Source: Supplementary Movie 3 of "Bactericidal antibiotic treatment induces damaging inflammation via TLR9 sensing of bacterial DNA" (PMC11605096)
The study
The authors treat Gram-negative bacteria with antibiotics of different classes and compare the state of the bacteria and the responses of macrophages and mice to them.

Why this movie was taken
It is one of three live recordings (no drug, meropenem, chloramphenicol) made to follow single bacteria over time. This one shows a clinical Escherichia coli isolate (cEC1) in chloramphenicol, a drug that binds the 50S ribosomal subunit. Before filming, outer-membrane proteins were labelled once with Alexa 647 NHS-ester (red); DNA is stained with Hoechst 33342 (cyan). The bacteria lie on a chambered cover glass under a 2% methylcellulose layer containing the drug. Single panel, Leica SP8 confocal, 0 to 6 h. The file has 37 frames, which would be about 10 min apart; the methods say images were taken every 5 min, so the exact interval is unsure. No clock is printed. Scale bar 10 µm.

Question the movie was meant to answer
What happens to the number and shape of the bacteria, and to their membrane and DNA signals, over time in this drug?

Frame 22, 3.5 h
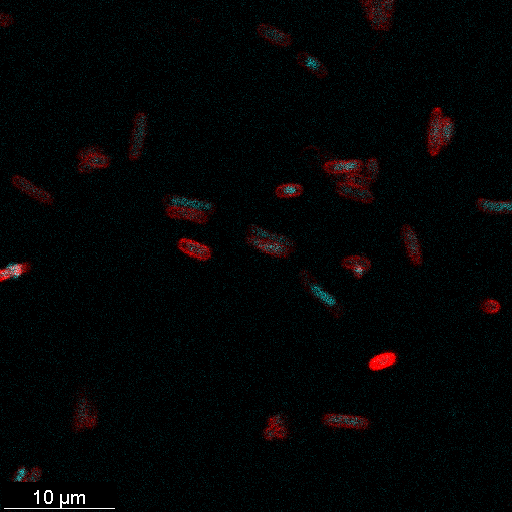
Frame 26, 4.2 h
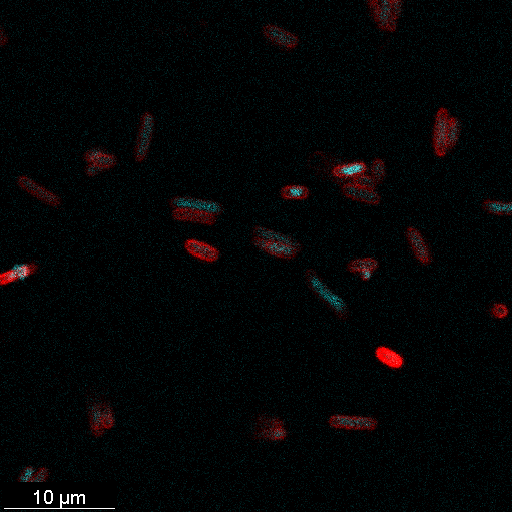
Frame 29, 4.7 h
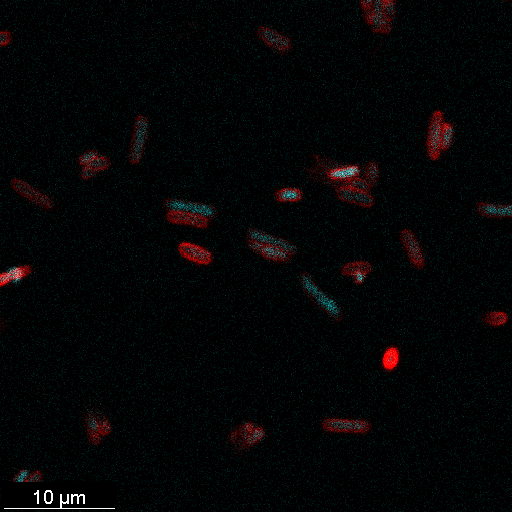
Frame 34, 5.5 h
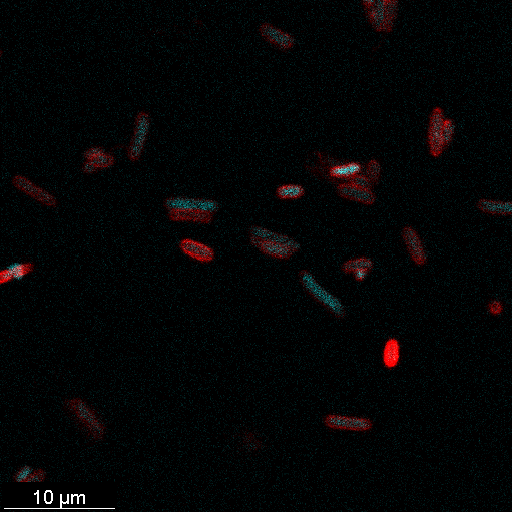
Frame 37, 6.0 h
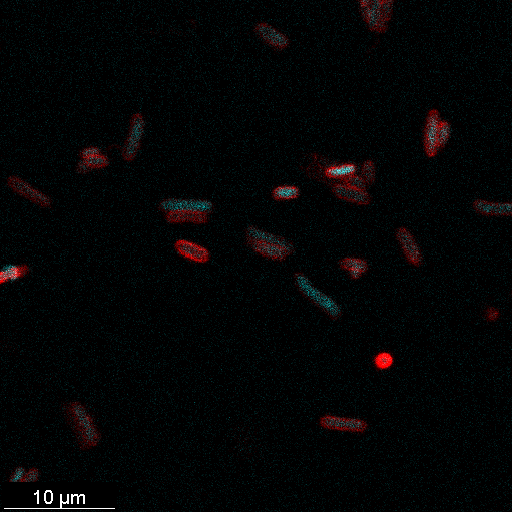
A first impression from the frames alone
Permeabilised bacterium condenses its nucleoid, then the DNA spreads to fill a shorter closed cell. Seen: Hoechst roughly doubles by 3.5 h and more than triples by 3.7 h. It forms a tight mass at 3.8 to 4.0 h, then spreads along the cell from 4.2 h while total signal stays similar. The surface-protein outline stays closed and the profile is about 15% shorter. Known: nucleoid size depends on crowding, ions, transcription and polysomes. Inference: an inner-membrane leak or depolarisation admits dye and drops turgor, first packing the DNA. Later loss of small molecules and crowding lets it expand inside an unbroken wall. This would be a non-lytic collapse within a bacteriostatic population. Tilt could explain the shortening, but explains the threefold signal rise less well.

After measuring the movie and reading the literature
A bacterium's DNA clumps, then refills shrunken cell
In a growth-stopping antibiotic, one E. coli cell suddenly showed about three times more DNA dye, its DNA packed into a small lump and then spread along most of a cell outline that had become about a quarter shorter without visibly bursting.

What the movie cannot test comes first: whether the membrane leaked, lost voltage or stopped pumping dye, and whether chloramphenicol or the imaging caused it. No impermeant dye, voltage reporter, z-stack or unilluminated control exists.

Chloramphenicol stops E. coli growing, and the paper uses this movie to show bacteria that stay intact, labelled and dim in Hoechst. One rod departs from that, and the first reader's description of it holds. Its Hoechst rises about 1.8-fold at frame 22 and threefold by frame 23, then stays flat. Within that plateau its DNA goes from 1.8-2.0 um to 0.9 um at frame 24, then to about 2.2 um. The red outline stays closed and shortens from about 3.7 to 2.75 um, nearer 25% than the reported 15%, so DNA goes from a third to about 80% of the cell. Constant dye means the DNA itself is redistributed. Rising red density in the shorter cell suggests that the labelled surface contracts. Neighbours show no matching step, which argues against focus, gain or bleaching; some tilt at frame 24 remains possible.

How general is it? Five examined cells have a clear dye step. Packing after the step is seen in 1 of 5. Compact DNA later lengthens in 4 of 5, and in the 2 measured the outline is shorter. The best partial repeat, the short rod to the left, was already compact before its dye rise, so it supports the refilling but not the packing. The fifth cell kept a bright spot, and a long rod brightened gradually with no step.

The interpretation is partly supported. Non-lytic inner-membrane failure with turgor loss fits best. Wong and colleagues described such collapse with dye entry under other drugs (PMC8055701). Refilling could reflect loss of polysomes, as proposed for rifampicin (PMC4488752; PMC12009437), but that is inference. Hoechst crosses intact membranes, so brightening alone is not proof of a hole. Abrupt brightening is commoner in the untreated movie, so dye and light damage is an equally likely trigger. The full sequence was clear in 0 of 2 other movies: one untreated cell is short then longer but tumbles unlabelled, and another brightens without packing.

The paper states only that static-treated cells keep low Hoechst. Fig. S8C shows the bright rod at 4 and 6 h without comment, and Fig. 5 is another assay. What is left as new is a clear single-cell order of packing and refilling, from one cell, with limited literature coverage. I class it as a new case of a known kind.

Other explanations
1. Hoechst plus illumination toxicity as trigger, drug incidental (about 50%; compatible with the same end state). For: 50 ug/mL Hoechst, repeated exposure, bright objects 0 rising to 9-17 in the no-drug movie versus 1 rising to 2-3 in chloramphenicol. Against: no unstained or unilluminated control; untreated cells multiply, and the count is a display threshold.
2. Loss of dye efflux or membrane energy without a leak (about 25%). For: Hoechst is a known efflux substrate. Against: does not by itself predict 25% shortening.
3. Dye-induced packing (about 20% as a contributor). For: packing follows the dye rise. Against: DNA spreads while dye is constant.
4. Tilt or focus (about 10%). For: single plane, cell repositions near frame 12, lump oblique at frame 24. Against: closed sharp outline at both ends, stable neighbours, threefold brightness, longer DNA in a shorter profile.
5. Ordinary chloramphenicol compaction (about 5%): published as minutes-scale and population-wide; here one cell at 3.5 h.
6. Saturation: 13 pixels in one frame; rejected.

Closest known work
Nearest: PMC8055701 (Wong 2021), opened as keyword passages, a check. E. coli under aminoglycosides or fluoroquinolones show cytoplasmic condensation through membrane damage and outflow, loss of turgor and SYTOX Blue entry, unlike lysis by beta-lactams. Same: non-lytic membrane failure with dye entry. Left as new: only the order of DNA packing then refilling in a shortened cell, in one cell, in chloramphenicol; not seen in the passages returned.
PMC12009437, opened (passages), a check: chloramphenicol contracts nucleoids within minutes and contraction continues; rifampicin contracts then re-expands them. Differs: fixed populations, no dye jump or shortening.
PMC4488752, opened (passages), a check: re-expansion after rifampicin attributed to polysome breakdown.
PMC3973593, opened (passages), a check: chloramphenicol condenses the Salmonella nucleoid; no such sequence in passages read.
Abstracts only: PMC6338858, PMC11352940, PMC3567139: membrane-active peptides that rigidify DNA, condense nucleoids or depolarise cells.

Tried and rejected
First axis fit hit its angle limits and picked up an adjacent cell; replaced by a wider fit, after seeing its instability. Untreated integrated Hoechst was negative because the background patch contained cells; unusable. No field-wide focus, gain or bleaching step found.
Other chlor cells: bottom-left steps at frame 12 at 0.7-0.8 um, then 1.1-1.4 um from frame 17; right cell of the upper-right pair steps at frame 16 at 0.8-0.9 um, then a noisy 1.1-1.9 um. Neither has a measured cell length (clusters, scale-bar edge). Neither shows packing, since pre-step lengths are too noisy (0.5-1.6 um).
Against the reading: x358,y240 spot did not spread; a long rod brightened gradually (8k to 28k) and its DNA lengthened without a step; a top cell had compact DNA from early on and left the plane at frame 24 without spreading. An untreated rod that brightened at frames 19-27 stayed 2.4-2.8 um without packing.
Literature searches for the two-step order gave no direct match, titles and abstracts only.

